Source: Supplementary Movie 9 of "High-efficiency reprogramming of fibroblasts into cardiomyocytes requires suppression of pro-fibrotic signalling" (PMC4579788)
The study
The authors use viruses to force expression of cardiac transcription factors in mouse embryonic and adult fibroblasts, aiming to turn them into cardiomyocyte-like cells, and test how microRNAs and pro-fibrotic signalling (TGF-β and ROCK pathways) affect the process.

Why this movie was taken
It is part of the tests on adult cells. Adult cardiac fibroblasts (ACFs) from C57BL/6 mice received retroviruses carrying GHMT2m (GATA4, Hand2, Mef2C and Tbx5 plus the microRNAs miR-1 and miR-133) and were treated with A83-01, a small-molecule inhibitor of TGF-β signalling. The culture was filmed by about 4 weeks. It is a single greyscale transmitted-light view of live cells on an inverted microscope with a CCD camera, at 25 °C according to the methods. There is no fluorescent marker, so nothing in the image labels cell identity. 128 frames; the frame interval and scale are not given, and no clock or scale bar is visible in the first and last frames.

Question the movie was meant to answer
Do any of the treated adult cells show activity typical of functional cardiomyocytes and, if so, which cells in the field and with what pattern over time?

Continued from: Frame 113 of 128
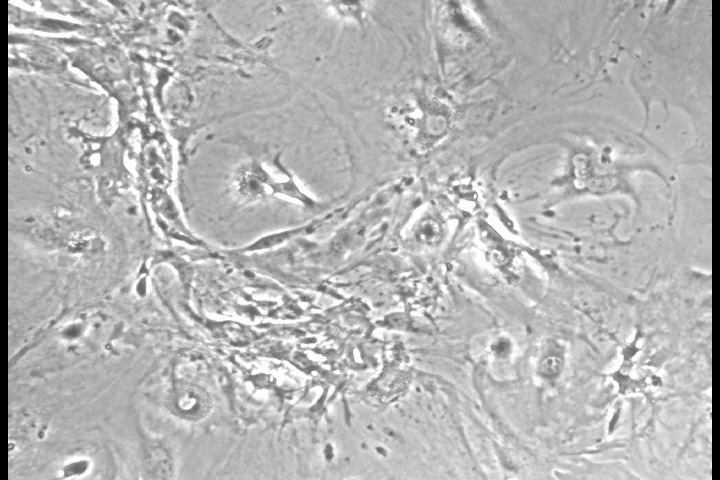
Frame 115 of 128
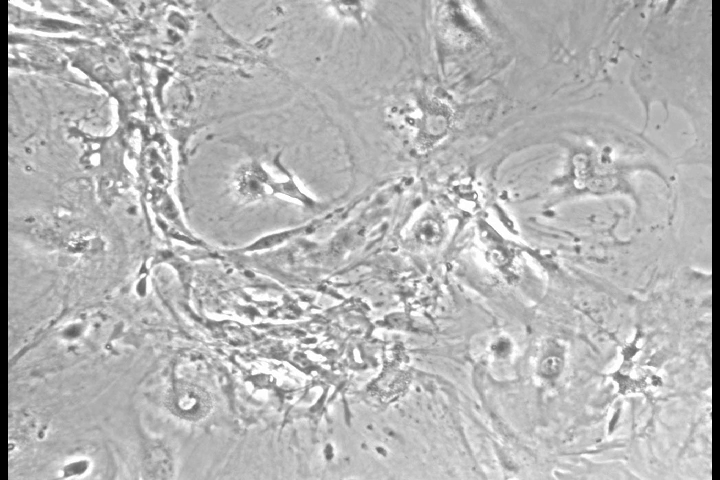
The cord begins to relax from its fifth beat, and the dense cluster is close to rest. The upper cord's contents move back from their extreme position between frames 113 and 115, while the deformation shifts down toward the middle of the cord. Cells just behind the front recover as cells ahead of it are engaged, which fits an active wave better than a single pull on an elastic strand, because a pull would move every part in step.

The cluster's lower strands have nearly regained their resting positions by frame 115, so their contraction reversed fully within about six frames of starting. The packed cells next to the round-nucleated cell are also relaxing, and the thick cell beyond it is at rest. The spindly cell stays in register with the broad cell's granules. The two large groups thus recover in the same interval, but each along its own path.

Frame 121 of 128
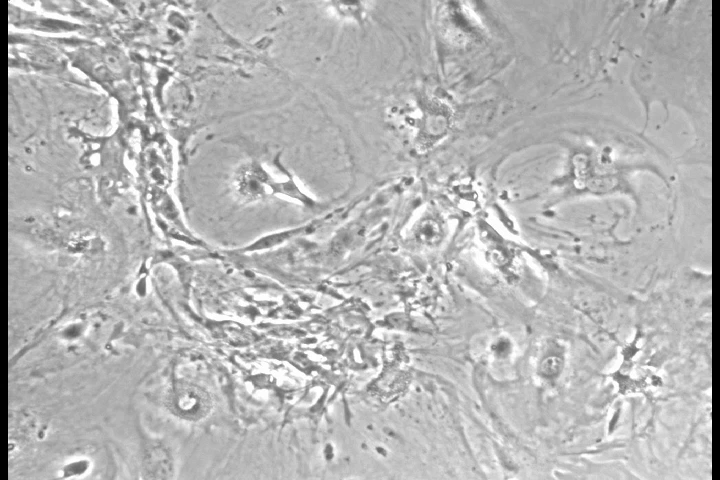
The cord's fifth contraction travels on and weakens. The upper cord is back at rest by about frame 119, and the front reaches the lower cord at frames 120–121 with a smaller deformation than in the first, third and fourth beats. Conduction along the cord therefore varies: one front faded midway, and this one arrives weakened. The weaker fronts followed shorter pauses than the strong fourth one, which would fit incompletely refilled calcium stores, but five beats are too few to show that.

The dense cluster's upper strands contract again at frames 117–118, with the movement heading toward the side nearer the cord. The granular cells beside the cluster start another twitch at frames 120–121, and the packed cells next to the round-nucleated cell twitch at the same time. The thick cell beyond it is at rest. The broad cell and the spindly cell stay still, so contractile activity remains restricted to the packed and thick groups.

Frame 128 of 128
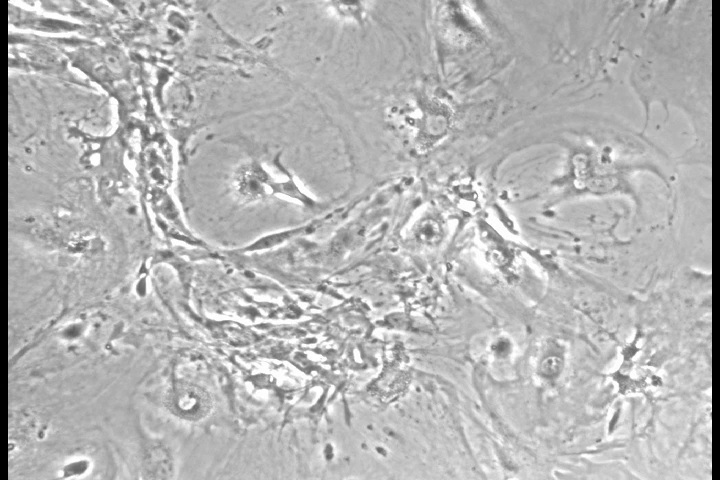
The movie ends with new contractions under way. The lower cord finishes relaxing by frame 124 and the whole cord then rests. The granular cells beside the dense cluster peak at frame 122 and recover by about frame 125. At frames 126–128 the thick cell beyond the round-nucleated cell deforms around its ring again, the cluster's strands start to shorten, and the packed cells next to the round-nucleated cell move at frame 128.

Across the movie the cord has beaten five times, with peaks near frames 6, 30, 54, 88 and 113, and the other groups have repeated at their own, less regular intervals. These cells shorten and return to the same form again and again, as functional cardiomyocyte-like cells should. The frame interval is unknown, so no rate in beats per minute follows. The broad, thin cells and the spindly cell never contracted visibly. That cannot tell unconverted fibroblasts from cells that express cardiac genes without working sarcomeres or calcium release.

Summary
GATA4, Hand2, Mef2C and Tbx5, with miR-1 and miR-133, push adult cardiac fibroblasts toward a heart-muscle program, while A83-01 blocks TGF-β receptor signalling that would favour the myofibroblast state. Part of this culture beats. The packed and thick cells repeatedly shorten and spring back to the same form, and the broad, thin cells around them stay still.

The cord gives the clearest beats. Its upper end shortens with peaks near frames 6, 30, 54, 88 and 113, each lasting about eight frames, and a contraction front then travels slowly down the cord toward the dense cluster. The front reached the lower cord in the first, third and fourth beats, faded midway in the second and arrived weakened in the fifth. The cluster's lower strands contracted strongly near frames 27, 44, 81 and 111, and its upper strands beat more often, with fronts moving toward the side nearer the cord. The thick cell beyond the round-nucleated cell contracted strongly near frames 33 and 83, with weaker twitches between. Granular cells beside the cluster and packed cells next to the round-nucleated cell also beat. Strands attached to the cord were pulled with it, and the round-nucleated cell moved slightly with its packed neighbours, probably passively.

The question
Yes. Some treated adult cells show spontaneous, repeated contraction and relaxation typical of functional cardiomyocytes. They are the cord, the dense cluster, the thick cell, and the two smaller groups of granular and packed cells. The pattern is local and asynchronous. Cord intervals are 24, 24, 34 and 25 frames; lower-cluster intervals are 17, 37 and 30; the granular cells repeat every 16–25 frames. Between the cord and the other beating groups I find no shared timing beyond chance. The broad cell beside the cord and the spindly cell on it do not visibly contract.

In other work, adult mouse cardiac fibroblasts reprogrammed with a TGF-β inhibitor also beat (PMC3935923). This movie has no untreated control, so it cannot show that A83-01 caused the beating. No marker shows identity, sarcomeres or calcium, and the unknown frame interval prevents a rate in beats per minute.

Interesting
1. The cord's contraction front takes longer to run down the cord than the upper cord takes to complete a twitch. An action potential should cross so short a path far faster, so a calcium wave is probably driving it; isolated mouse heart cells carry such waves at about 50–100 µm per second (PMC13754233). I am confident of the travelling front and moderately sure of the cause. Serial mechanical pulling is an alternative. Fast calcium and voltage imaging with a ryanodine-receptor blocker, and a myosin inhibitor to remove pulling, would separate them.

2. Nearby groups keep different clocks. Poor gap-junction coupling, or unconverted fibroblasts between converted cells, could explain it. I am confident of the asynchrony and unsure of the cause. Connexin-43 staining, dye transfer and pacing one group while imaging the others would test it.

3. The thick cell contracts in two ways: strongly across the cell near frames 33 and 83, and weakly around its ring near frames 54, 76, 95, 111 and 127. Calcium release may sometimes stay in one region, or a hidden neighbour may tug the ring. Confidence is moderate for the pattern and low for the cause. Calcium imaging within that cell, followed by α-actinin staining, would show whether release and sarcomeres cover the whole cell.

